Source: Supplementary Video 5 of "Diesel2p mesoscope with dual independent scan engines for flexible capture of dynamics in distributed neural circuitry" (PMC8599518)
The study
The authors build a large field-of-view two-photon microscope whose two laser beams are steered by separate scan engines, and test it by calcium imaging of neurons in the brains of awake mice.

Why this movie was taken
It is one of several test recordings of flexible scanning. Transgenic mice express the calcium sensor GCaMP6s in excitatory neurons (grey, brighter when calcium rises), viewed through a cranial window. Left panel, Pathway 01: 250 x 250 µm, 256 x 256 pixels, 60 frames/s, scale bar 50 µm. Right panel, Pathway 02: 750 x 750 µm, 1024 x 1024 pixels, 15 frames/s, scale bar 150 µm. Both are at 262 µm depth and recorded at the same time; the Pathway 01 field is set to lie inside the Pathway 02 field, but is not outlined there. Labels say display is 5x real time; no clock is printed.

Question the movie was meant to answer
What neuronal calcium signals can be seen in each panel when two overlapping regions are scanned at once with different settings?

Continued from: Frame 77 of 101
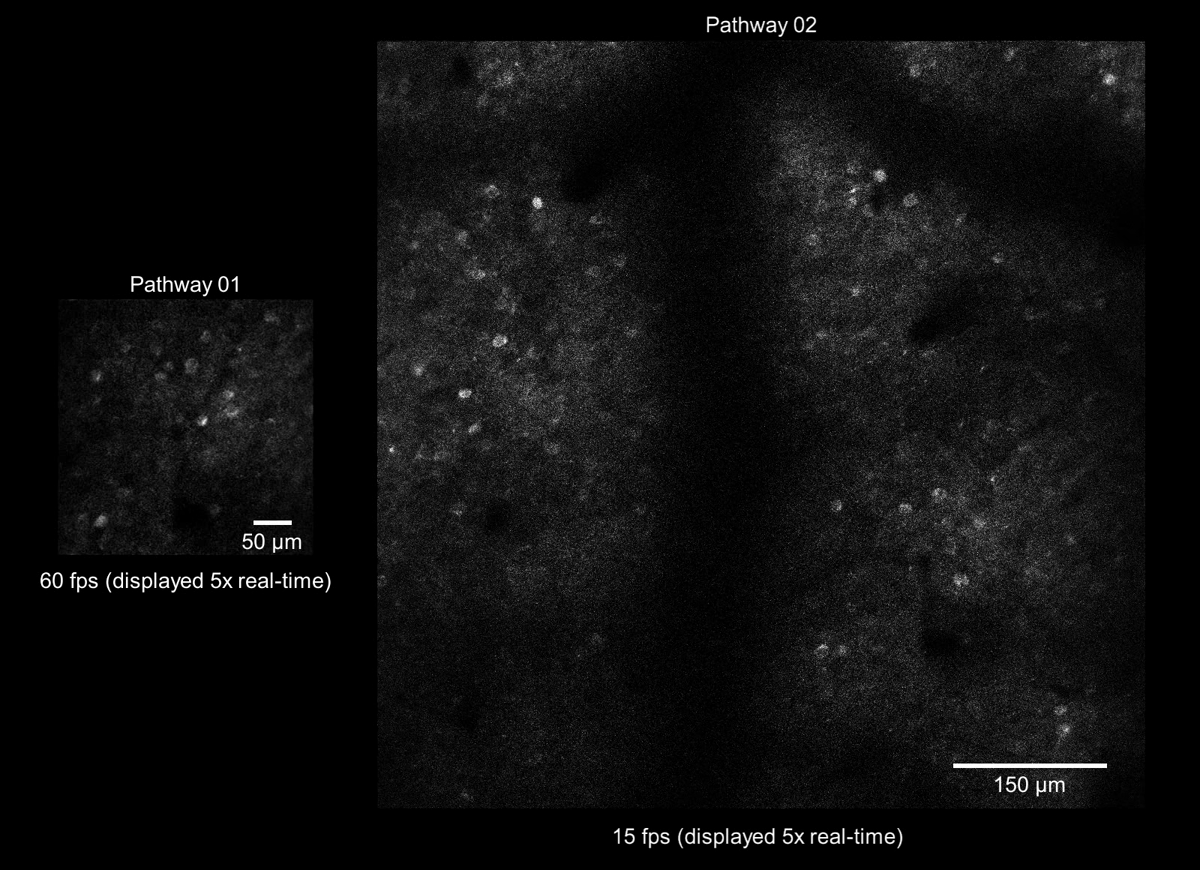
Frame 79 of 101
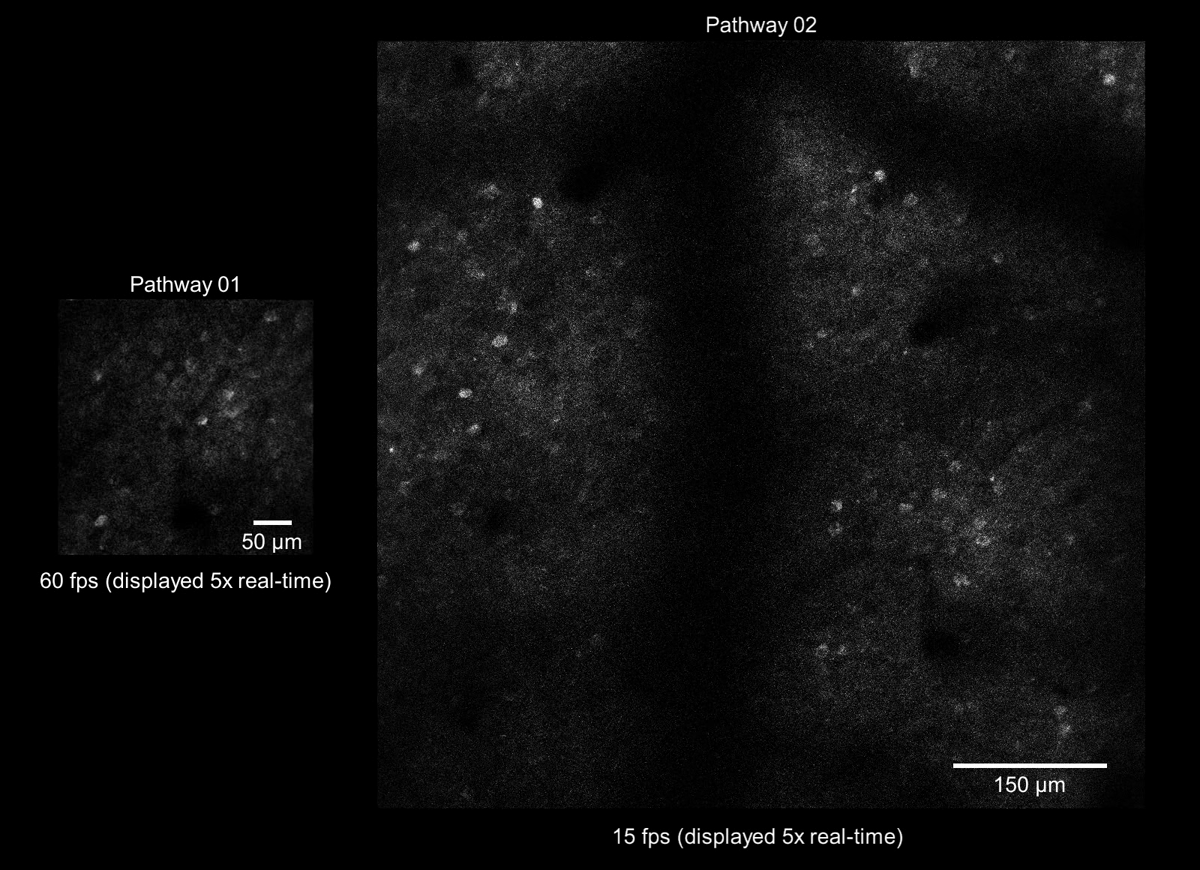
Neurons far apart in the large territory start calcium transients almost together, while the small patch quietens further. Most of the change comes in the last step. On the very bright cell's side, one soma goes from dim to clearly lit, and another roughly 110 µm away strengthens. Across the vascular shadow, a soma emerges just below one already active. Shared input or a brain-state change could align them, but with dim cells between them and only one step to judge by, chance is equally possible.

In the patch, the compact soma and several other cells weaken, probably because spiking has slowed and calcium is being cleared. Its adjacent pair, lit by the previous frame, now stands out at the matching place in the large field as two dark-centred somata, again fitting the display offset. The soma emerging across the shadow is another such match: it and one of the pair rose within about one frame of each other in the patch, some five frames earlier. Their near-coincidence therefore recurs in an independent recording and is real, whatever its cause. The ring-shaped neuron that had just appeared in the large field is already fading, as its earlier decay in the patch predicted.

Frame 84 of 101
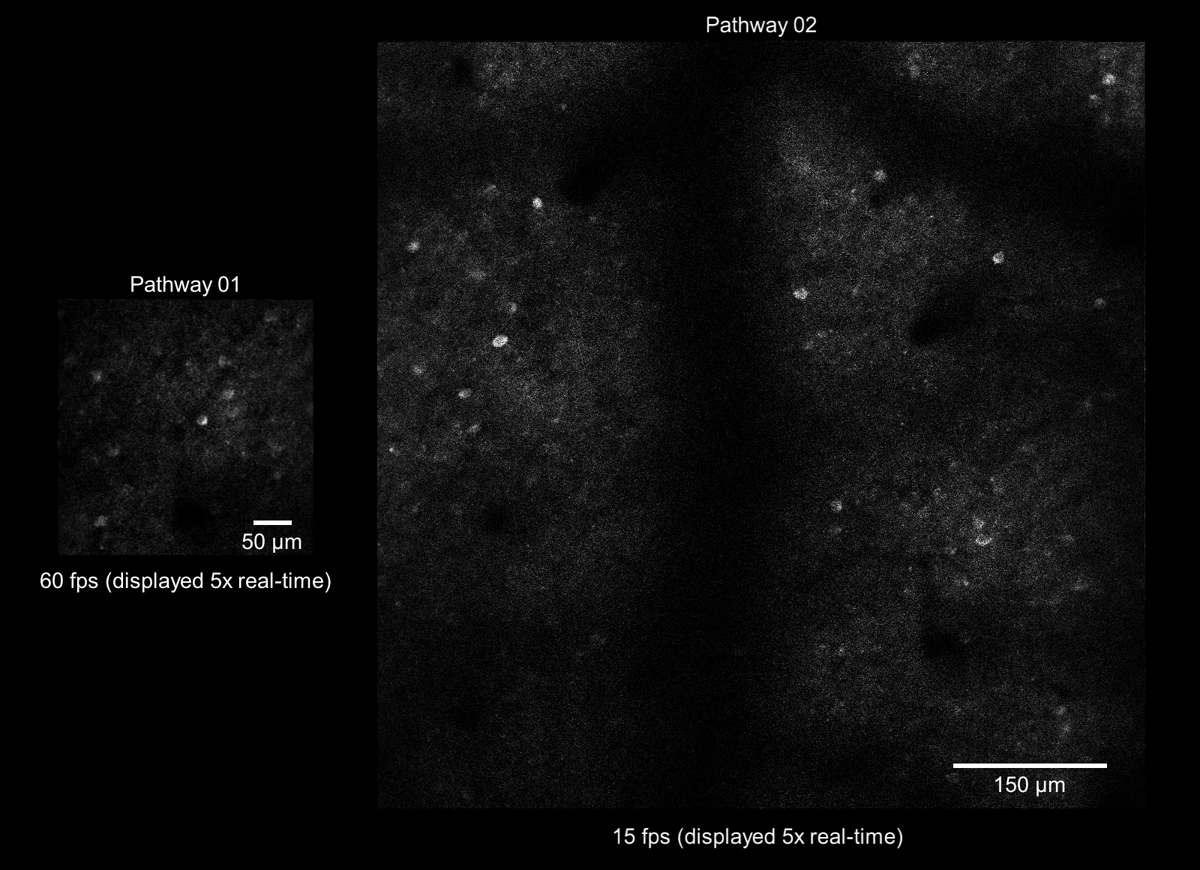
Two neurons about 200 µm apart start strong calcium transients in the same displayed step, on the patch's side of the vascular shadow but outside the patch. One lies at the shadow's edge and the other near the slanted vessel. Both stay lit for the rest of the interval, probably because their neurons keep firing or because GCaMP6s is still releasing calcium slowly. Across the shadow, a dark-centred soma strengthens in nearly the same step and also stays bright, while a neighbour dims. Shared input could align the three, but most cells between them stay dim, so chance remains possible.

Around the patch's counterpart, many somata sink toward the neuropil. The adjacent pair fades in the patch, and its large-field match weakens unevenly, with one partner staying brighter as a ring.

In the patch, a compact soma beside that pair brightens and remains strong, and another emerges faintly above the pair. The compact soma's match is still a weak spot, but it rises a little at about frames 80–81, roughly five frames after the patch cell's previous step. Its timing therefore fits the display offset, and focal depth or sensitivity more probably explains the low brightness.

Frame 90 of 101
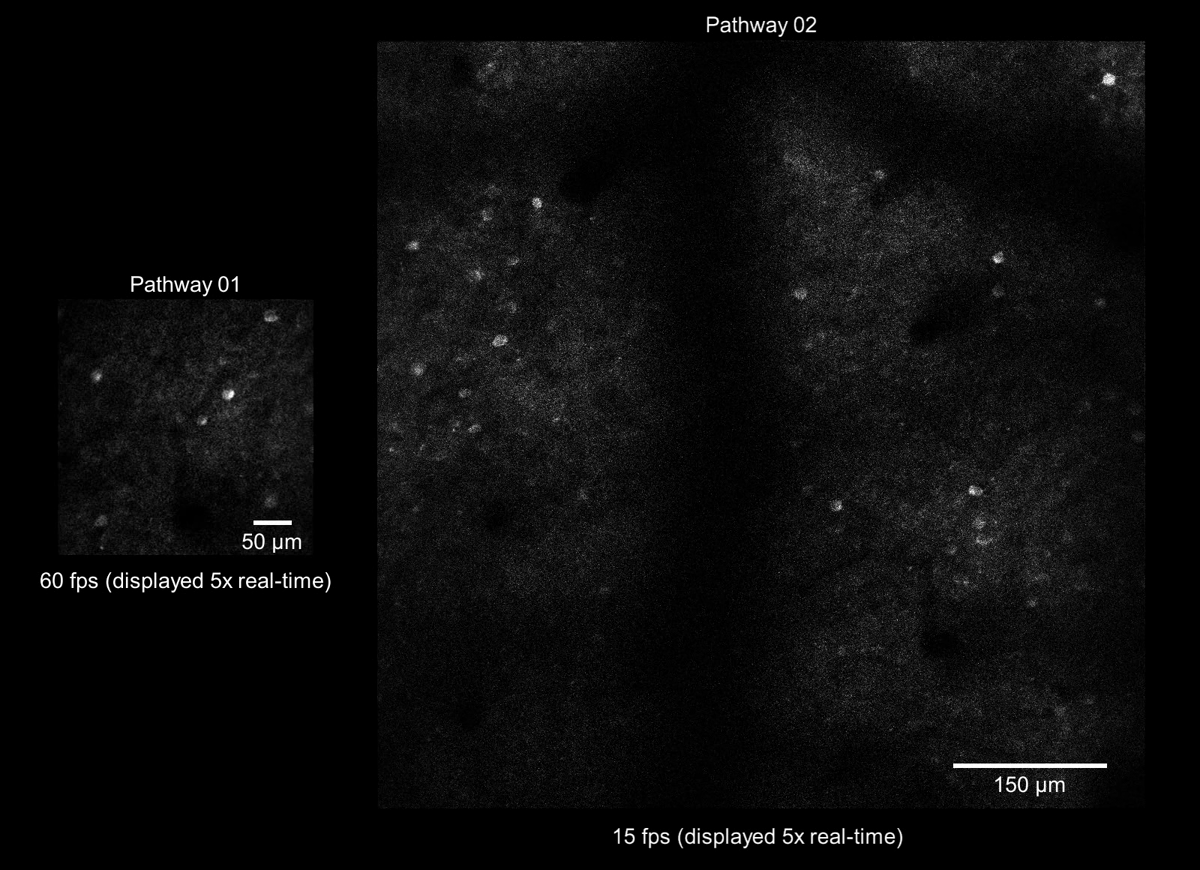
One neuron of the patch's fading pair is active again. Its soma brightens over two or three displayed frames to become the brightest cell there, probably because a new spike burst overtook calcium clearance. The compact soma beside it dims, as does the cell above, while two somata nearer the patch's edges emerge. The partner cells do not follow, so this looks like separate firing.

The soma above the pair, already faint in the patch at frame 84, now has a clear match in the large field, which brightens over several frames. This fits the display offset. The compact soma's match stays weak, so offset alone still does not explain that cell. The newly bright cell's match remains dim, and should brighten soon.

Elsewhere, a soma beyond the shadow's branch in the far corner brightens strongly, and two across the shadow rise one after the other. Of the two neurons that began together earlier, the one at the shadow's edge weakens while the other stays lit, so their activity has diverged, even if shared input started it.

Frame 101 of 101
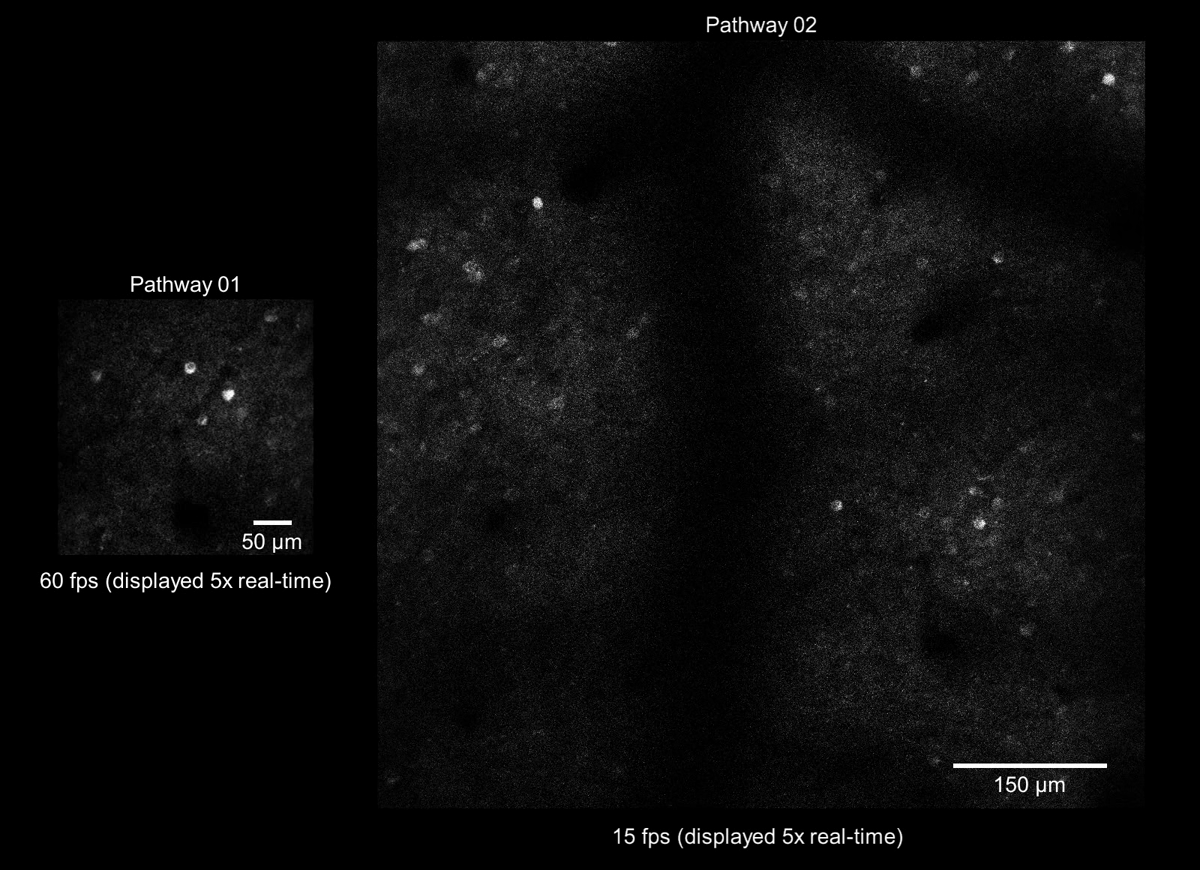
The recording ends with the ensemble still changing members: one patch neuron keeps its calcium high while another starts. The reactivated cell of the earlier pair dips slightly, then brightens again, probably because a further spike burst added to a transient still decaying. The compact soma beside it brightens and fades over the same stretch. In the last two frames, a dark-centred soma goes from nearly invisible to bright, probably with a strong burst; it lies exactly where the ring-shaped neuron of frames 71–77 was, so it is probably that cell firing again.

The reactivated cell's large-field match is clearly lit by frame 94 and stays bright, as predicted, while the soma above it fades. The patch's weak soma near its lower edge also appears there as the original declines. The compact soma's match rises about six frames after the patch cell, though it stays weak. All these support the display offset; the last cell's onset comes too late to test.

Across the vascular shadow, one soma strengthens and stays bright, and another enlarges into two adjoining ones, while a third dims. The very bright, evenly filled cell, which had dimmed slowly, climbs by about half from frame 94, while neighbouring somata stay level or dim: another transient of its own. These staggered changes look like separate spike bursts, not a wave.

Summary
Excitatory neurons in awake cortex, probably layer 2/3, take in calcium when they spike, and GCaMP6s turns each burst into a quick brightening of the soma and a slower fade: in both panels strong transients rise in about three displayed frames and lose half their height in about seven. Pumps and buffers then clear the calcium. No clock is printed, so times are given as frame numbers.

Activity starts sparse at frame 1 and changes membership throughout. By frame 33 most of the bright cells have changed. The large field's visibly lit somata increase from about 60 at frame 1 to 80–90 at frames 53 and 77, then fall to about 50 at frame 101, when only a handful remain lit in the patch. Around frames 71–73 some 20 large-field neurons start transients almost together as the overall glow swells by about a fifth; the patch's glow peaks some five frames earlier, as its display lead predicts. At frame 77 the patch's ring-shaped neuron is visible in both panels. At frame 101 the central soma is bright again, and so is a dark-centred cell at the ring-shaped neuron's position, probably the same neuron. No wave crosses the tissue. Most rises and fades look like separate spike bursts.

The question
Both panels show soma-sized calcium transients in scattered neurons. The patch resolves individual somata, dark nuclei and a few processes. The large field shows many more neurons, on both sides of the vascular shadow. The movie answers the question clearly at this qualitative level: frames 33, 53, 77 and 101 show active cells in both panels.

The panels also agree cell by cell. The patch maps onto the large field at a single position beside a vessel, and for most patch cells the two panels' time courses match well once the large field is shifted later. The lag is not fixed: it grows steadily from about two displayed frames at the start to about six near the end. The patch is therefore shown early and slightly too fast relative to the large field, by about 5%, perhaps because its true frame rate is a little below the nominal one. A conduction delay cannot explain this, since the same cells are seen twice. The compact soma follows the lag too, but with a weak large-field signal, so focal depth or sensitivity probably differs. The patch's 50 µm bar is also drawn too short for its stated 250 µm field. Spike counts, precise timing across panels and any benefit of 60 frames/s cannot be judged.

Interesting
Some patch neurons return repeatedly. The central soma is lit in all five frames above, the compact soma steps up at about frames 60, 76, 82 and 92, and the ring-shaped neuron of frames 71–77 probably reactivates at frame 100. This could mean unequal excitability or input. I am fairly sure of the recurrence, but not of its cause. Longer recordings with spike inference, and targeted electrophysiology, would test it.

The very bright, evenly filled soma loses about a third of its light between frames 20 and 57, jumps back within three or four frames at 58–61, declines again and rises once more from frame 94. The field does not drift, and neighbouring cells do not move with it, so a focal shift is unlikely. Its light is thus at least partly calcium-dependent, with fast rises and slow falls. A filled nucleus has been treated as a sign of an unhealthy, overexpressing cell in other work (PMC4177405), and this cell may still be one; a calcium-independent red marker would help to tell.

Neurons sometimes start together. The large-field grouping at frames 71–73 exceeds what independently shifted traces give, but the patch's own clusters, as at frames 32–34, do not. Shared input or a brain-state change could cause the former; I have moderate confidence in the grouping and low confidence in the cause. Running or pupil records, correlations against distance, and then single-cell photostimulation would test this.

